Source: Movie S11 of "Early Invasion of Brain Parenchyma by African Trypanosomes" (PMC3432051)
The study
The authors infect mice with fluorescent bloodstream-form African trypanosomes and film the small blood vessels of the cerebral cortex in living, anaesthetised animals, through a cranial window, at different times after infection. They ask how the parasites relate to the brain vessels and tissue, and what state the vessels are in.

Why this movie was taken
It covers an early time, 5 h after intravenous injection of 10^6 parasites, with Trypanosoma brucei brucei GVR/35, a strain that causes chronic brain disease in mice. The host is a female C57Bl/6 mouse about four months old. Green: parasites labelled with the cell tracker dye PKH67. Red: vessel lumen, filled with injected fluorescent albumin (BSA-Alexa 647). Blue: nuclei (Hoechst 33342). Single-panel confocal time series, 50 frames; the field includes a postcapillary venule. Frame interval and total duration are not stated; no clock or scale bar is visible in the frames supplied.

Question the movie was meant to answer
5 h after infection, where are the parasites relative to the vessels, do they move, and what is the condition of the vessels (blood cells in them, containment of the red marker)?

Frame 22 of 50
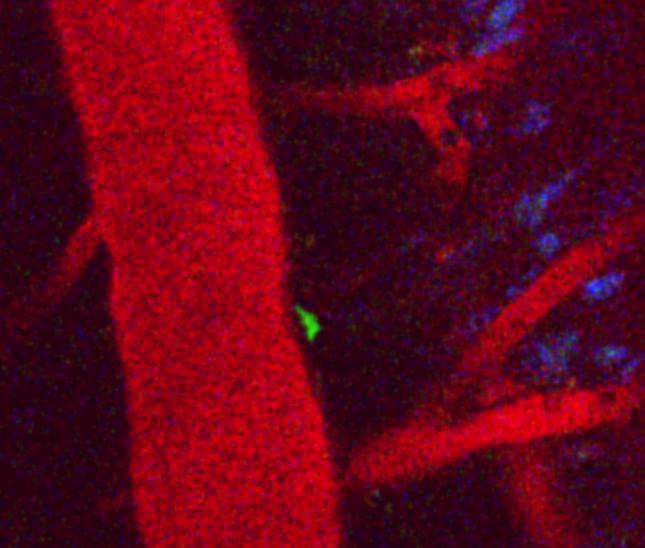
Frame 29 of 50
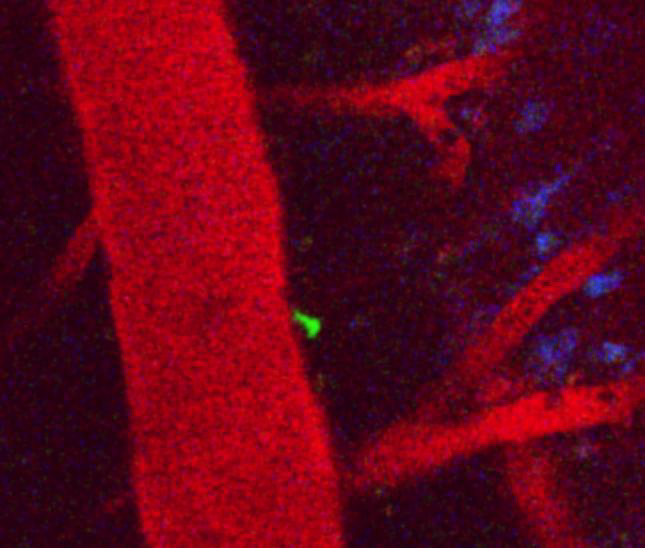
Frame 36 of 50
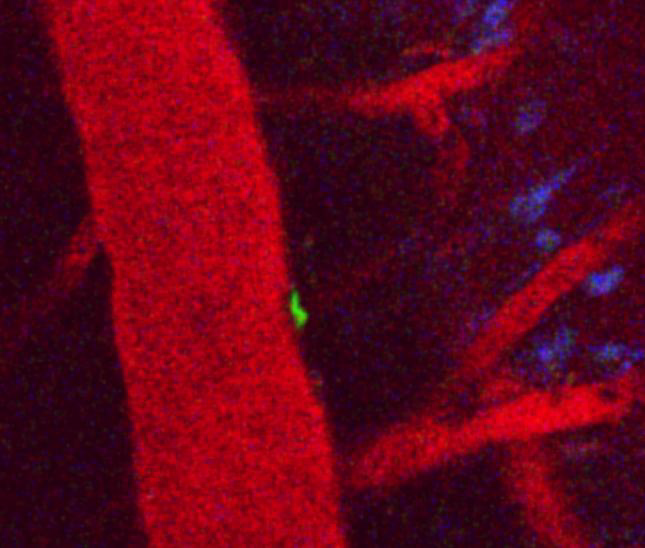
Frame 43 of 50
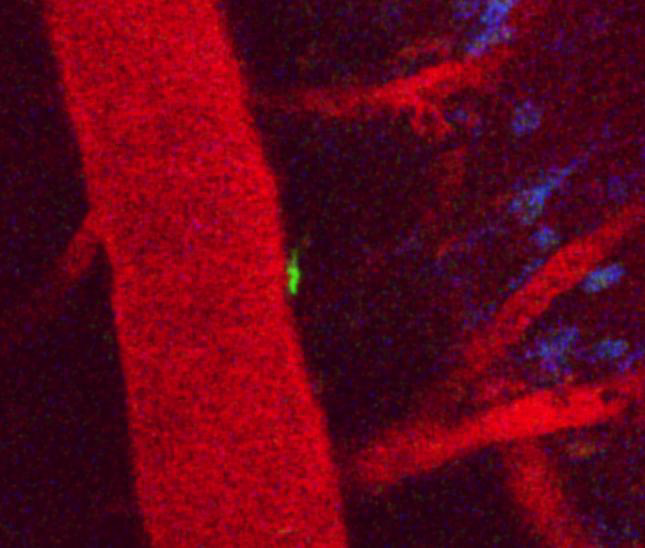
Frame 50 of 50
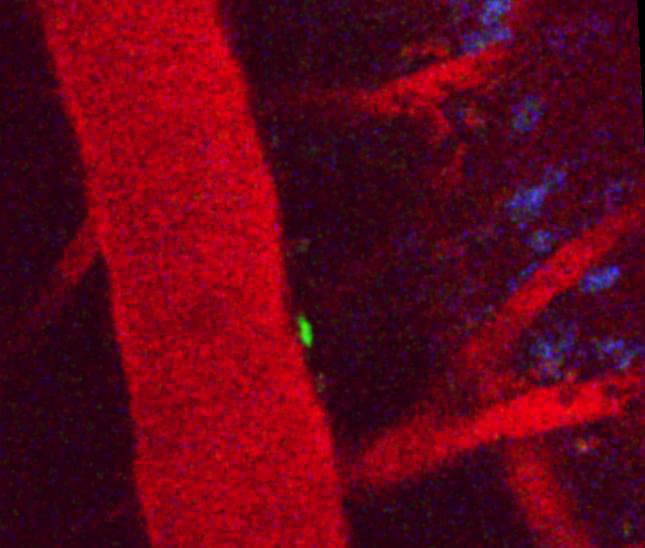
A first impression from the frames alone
It switches from bending in place to creeping along the wall, then reverses without turning round. Frames show: little net travel to 35, a step at 36, most of a body length toward the upper branch by 43, then about one and a half body lengths back by 50, while nearby nuclei hardly shift. The slimmer end leads on the way out and mostly trails on the way back. Inference: release from a tether or tight site, then forward and reverse flagellar swimming in a narrow track. Caveat: the focal plane also shifts near 35-36, so the onset is less secure than the reversal.

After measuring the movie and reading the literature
Brain-vessel parasite slides along wall and back
Five hours after infection one trypanosome outside a mouse brain vein wriggles on the spot for about 55 seconds, then slides about 12 µm along the wall and about 15 µm back, probably without turning round, although which end leads could not be tested directly.

What cannot be tested comes first: this movie has no flagellar marker, no depth stack and too slow a frame rate to see the beat. Tail-first swimming is therefore an inference from one parasite making one excursion.

Movie S11 shows a single dye-labelled trypanosome just outside a brain venule, 5 h after infection. Matching the paper's stamped panels to frames gives 1.63 s per frame and about 0.25 µm per pixel (inference). For about 55 s the cell bends while its centre wanders about half a micrometre. From frame 35 it travels 11.6 µm along the wall, reaching its extreme at frame 42, then returns 15.2 µm by frame 50, slightly past its start. This holds at four thresholds. Tissue estimates disagree by up to about 2.5 µm, but none goes out and back, and a speck at the wall stays put. Steps to 3.3 µm/s are too fast for a crawling host cell (established knowledge).

Two measurements weaken the interpretation. The focus measure falls at the onset, is lowest at the turning point and partly recovers; a pure focus effect is still unlikely, because travel exceeds the visible body length at steady brightness. The slimmer end points up the wall in 9/9 outward and 7/7 return frames at the default threshold, but in 5/9 and 6/7 at the strictest, and the measure is noisy in S3, where a trypanosome turns fully round between two frames. I put a return without turning at 0.65. Release from a tether is not supported, since neither end is fixed during the pause. Passive pushing by fluid is untested.

Partial support comes from 1 of 5 other movies: in S6 an extravascular parasite slides about 5 µm to and fro on one arc, thin end mostly visible on the same side, though some of this is bending. S1 pivots, S10 leaves the plane, S3 turns round, S4 is too short.

The source prints the displaced positions in Fig. 8 but says only "motile", and elsewhere that trypanosomes travel flagellar tip leading. Backward swimming under confinement is established: T. brucei in pillars and collagen (PMC3499580), several species in blood films (PMC4752354), tsetse tissue (PMC5570225) and a fish trypanosome in living fin (PMC6759355). What remains new is the setting, one parasite beside a mouse brain venule. Fast volumetric imaging with a flagellar marker would settle it.

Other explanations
1) Focus shift slicing a still body: the loop defocuses at onset and its correlation is lowest at frame 42, recovering partly (0.59 to 0.65-0.79), which is against me; but brightness is steady and total travel (11.6 then 15.2 µm) exceeds the visible length and most of a 20 µm body. 0.07 as sole cause; it may contribute to apparent shape.
2) Tissue drift or vessel motion: estimates disagree by up to about 2.5 µm but none reverses with the parasite. 0.02.
3) Turned round unseen between frames, flagellum-first both ways: possible in 1.63 s (S3); 6-7 of 7 return frames keep the slim end up, but the proxy is weak. 0.25.
4) Passive push by perivascular fluid: not tested; the one-off timing and the still speck argue weakly against it (the speck may be fixed). 0.15; overlaps with a return without turning.
5) Host phagocyte carrying dye: steps to 3.3 µm/s are too fast (established knowledge); slow shape change (consecutive-frame correlation 0.78-0.97) does not itself exclude it. 0.03.

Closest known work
Nearest: PMC3499580 (Heddergott 2012; passages opened). T. brucei bloodstream forms reverse the beat and swim backward in close pillars and collagen. Same species and behaviour; in vitro, beat resolved.
PMC6759355 (Dóró 2019; opened): T. carassii swims backward in vivo in compact zebrafish fin and can anchor by its posterior end. Same kind in a living host; other parasite and host.
PMC4752354 (Bargul 2016; opened): backward swimming by beat reversal in several species including T. brucei, in blood films.
PMC5570225 (Schuster 2017; opened): T. brucei reversal in tsetse tissue.
PMC4400075 (2015; opened): fast extravascular GVR35 in mouse meninges, none in superficial parenchyma; no reversal in passages seen.
PMC3432051 (source): motility only; flagellum-first in S3.
Left as new: only the setting, one parasite beside a mouse brain venule.

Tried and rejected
Wall-contour registration: unstable, discarded. First registration failed on a library argument. Per-frame slim-end polarity: unreliable in the S3 check, kept only as block counts. Tether with one fixed end: not found. Mean loop brightness missed the focus change; template correlation caught it. Not possible with this movie: flagellar polarity, z position, beat direction, test of fluid flow.

